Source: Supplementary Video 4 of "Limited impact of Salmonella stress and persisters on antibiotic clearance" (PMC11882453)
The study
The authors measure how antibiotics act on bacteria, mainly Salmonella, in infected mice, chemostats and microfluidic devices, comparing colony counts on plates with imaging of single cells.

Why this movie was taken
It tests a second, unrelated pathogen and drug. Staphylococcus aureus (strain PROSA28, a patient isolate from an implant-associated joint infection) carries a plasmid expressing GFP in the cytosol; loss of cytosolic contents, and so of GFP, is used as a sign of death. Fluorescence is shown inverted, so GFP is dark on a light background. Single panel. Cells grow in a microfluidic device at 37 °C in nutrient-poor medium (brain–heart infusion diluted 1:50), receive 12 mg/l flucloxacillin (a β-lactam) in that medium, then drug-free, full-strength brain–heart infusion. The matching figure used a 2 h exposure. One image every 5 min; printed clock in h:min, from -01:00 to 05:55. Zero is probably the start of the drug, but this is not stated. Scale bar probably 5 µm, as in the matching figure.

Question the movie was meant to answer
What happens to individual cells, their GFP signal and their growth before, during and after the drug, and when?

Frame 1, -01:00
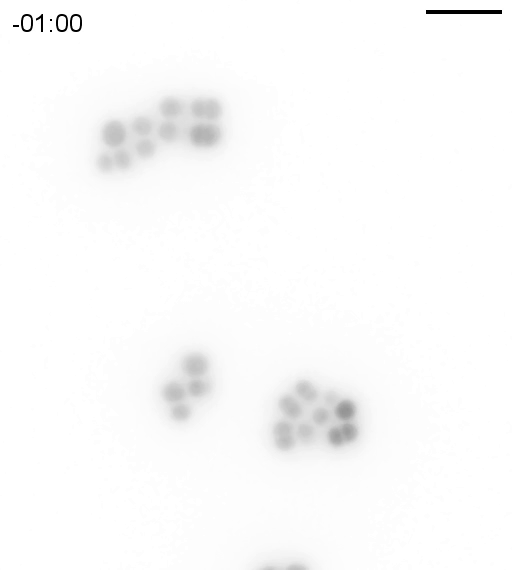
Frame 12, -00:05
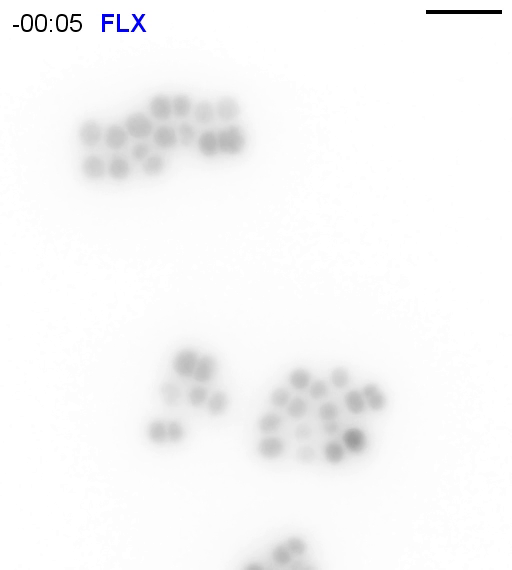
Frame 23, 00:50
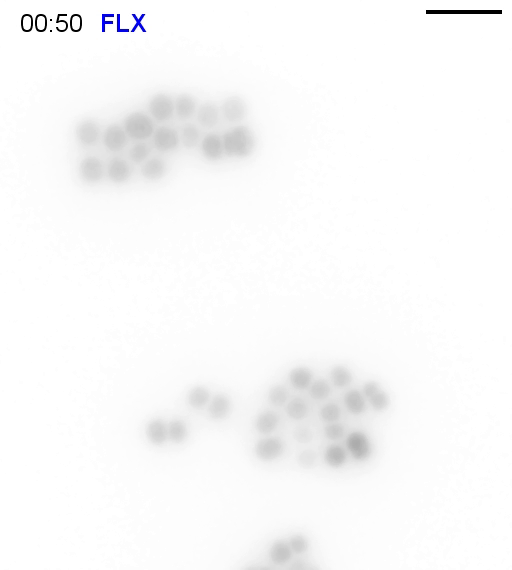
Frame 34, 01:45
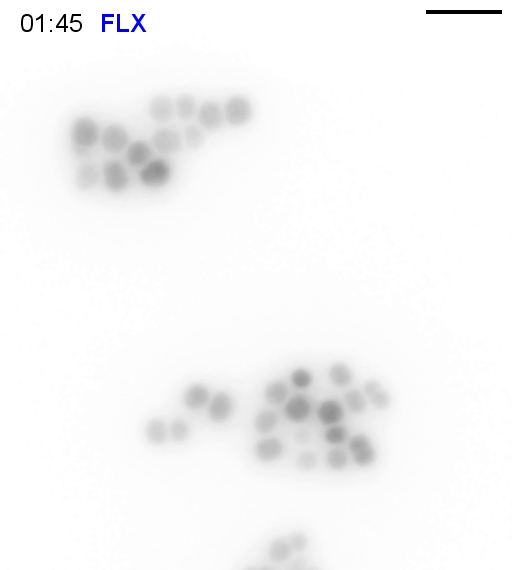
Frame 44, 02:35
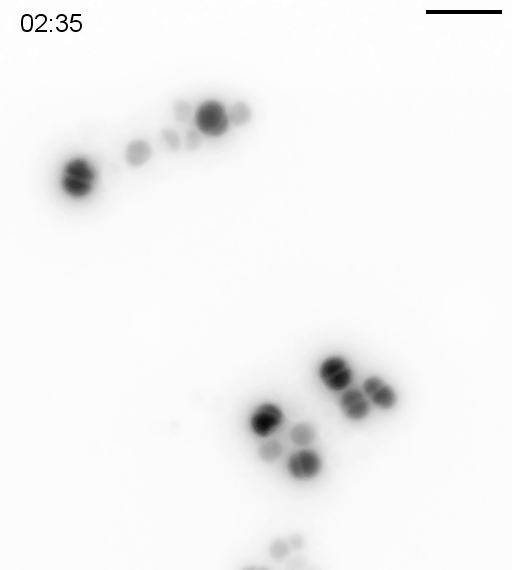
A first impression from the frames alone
The only visible founders are neighbours, probably sisters, and were the weakest in GFP before the drug. Seen: one weak body resolves into two very weak cells before FLX; both keep their place and both recover, while all other visible pre-drug cells are lost. Inference: shared survival of probable sisters suggests a tolerant state inherited over at least one division (slow metabolism, lower wall synthesis, cell cycle stage) rather than two independent lucky escapes. It is one pair, so chance or a local niche also fits.

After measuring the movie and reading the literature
Sister bacteria share their fate under antibiotic
In one film of staphylococci given a penicillin-type drug, the only two of 37 tracked cells seen to regrow were a dim pair that had separated from one body less than an hour before the drug, and in 7 of 10 other likely sister pairs both cells were lost within five minutes of each other.

The observation is real. In the lower right cluster a weak body at -01:00 resolves into two cells within about 20 minutes. When flucloxacillin starts they are the two dimmest of 15 cells in their cluster, and ranks 1 and 4 of 37 in the field after background removal. Both hold position, brighten and divide after the drug; the other 35 tracked cells lose GFP or leave by frame 53. One large daughter of the upper founder then vanishes between frames 54 and 55, so even this lineage loses members.

Whether tolerance is inherited cannot be tested with one surviving pair in one field. What the film can test is whether other sisters share the time of loss. In 7 of 10 likely pairs the two cells are lost within one frame, 5 minutes, and the mean difference is 1.7 frames against 9.2 after shuffling within clusters; six clearer pairs give p=0.0008.

A stricter test is less kind. Sisters lie close together, so I compared them with non-sisters at similar distance. Within 26.5 px these differ by a median of 4 frames against 1 for sisters: p=0.022 for all ten pairs, but 0.060 and 0.115 for the six and five clearer ones. Widening to 30 px gives p=0.002 to 0.030. In the survivors' own cluster, close non-sisters were often lost together too. Synchrony of sisters is therefore likely but not cleanly separated from position or older kinship. Pairing was automated, and some sisters may still be joined by wall and be lost together mechanically.

The proposed causes are untested. Simple dormancy does not fit, since the pair divided shortly before the drug and the lower cell brightened during it like the rest. The upper cell brightened less, so slow growth remains possible for it. Dim GFP is not a general predictor of late loss: it holds in one cluster of three. The reporter is a plasmid fusion to the pyruvate dehydrogenase promoter, so dimness could reflect metabolism or plasmid copy.

The paper shows this field in Fig. 4a and plots survival near 5% after 2 h. In the passages read it does not discuss sisters or pre-drug GFP. The nearest known case is one sibling pair of E. coli surviving ampicillin; inherited priming in E. coli and dim metabolic-reporter persisters in S. aureus are also in print. What is new is small: the same pattern in S. aureus with flucloxacillin, plus synchronous loss in ten further likely pairs. The authors imaged hundreds of cells, so their remaining fields could settle it.

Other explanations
1. Incomplete separation (about 20%): sisters still joined by wall are damaged or detached together. For: sisters sit 16-26 px apart, and pair 14,21 vanished in one interval. Against: pairs 4,7; 6,11; 17,13 were lost one after the other. Does not readily explain joint regrowth.
2. Chance (about 15%): 2 of 37 is 5%, near the plotted surviving fraction after 2 h. Two independent survivors would be sisters in about 1 of 36 cases, but the pair was picked after the fact.
3. Local niche or broader kinship (about 15%). For: near non-sisters in the survivors' cluster were often lost together. Against: the founders' own nearest neighbours, 25-37 px away, were all lost at frames 39-48.
4. Dimness is incidental (about 5% as a full account): plasmid copy, focus or promoter activity. The reporter is a plasmid fusion to the pdhABCD promoter; the Methods mention chloramphenicol for growth in BHI. Untestable here.
Shared cell-cycle age is one form of the preferred explanation and cannot be separated from metabolism.

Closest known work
Nearest: PMC12074638 (opened). E. coli under ampicillin: one sibling pair born before exposure both survived; the authors infer a lineage correlation and ask for more data. Same observation; left as new here are the species and drug, the pair's dimness, and loss times in 10 further likely sister pairs.
PMC10581089 (opened): E. coli persister levels inherited for about five generations in bulk fluctuation tests.
PMC6751062 (opened): S. aureus sorted by TCA-promoter GFP after ciprofloxacin; dim cells enriched in persisters. Same species and dim-survivor link, no lineages.
PMC6624276 (opened): E. coli under carbenicillin; pre-drug promoter activity predicts time to death, in either direction by gene.
PMC3527273 (opened): E. coli under streptomycin; responses cluster by sub-lineage.

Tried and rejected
Joint Gaussian fit for brightness: unstable in crowded cells, replaced by apertures. Gaussian size fits failed, replaced by blob scale, biased for dim cells. Low GFP as a general predictor of late loss: inconsistent between clusters. Simple dormancy: contradicted by the pre-drug division. Sister-specific synchrony against strictly distance-matched non-sisters: holds for ten pairs, not significant for the five or six clearer pairs with the first loss criterion. Searches for S. aureus sister fate under beta-lactams showed no direct match in the results returned.

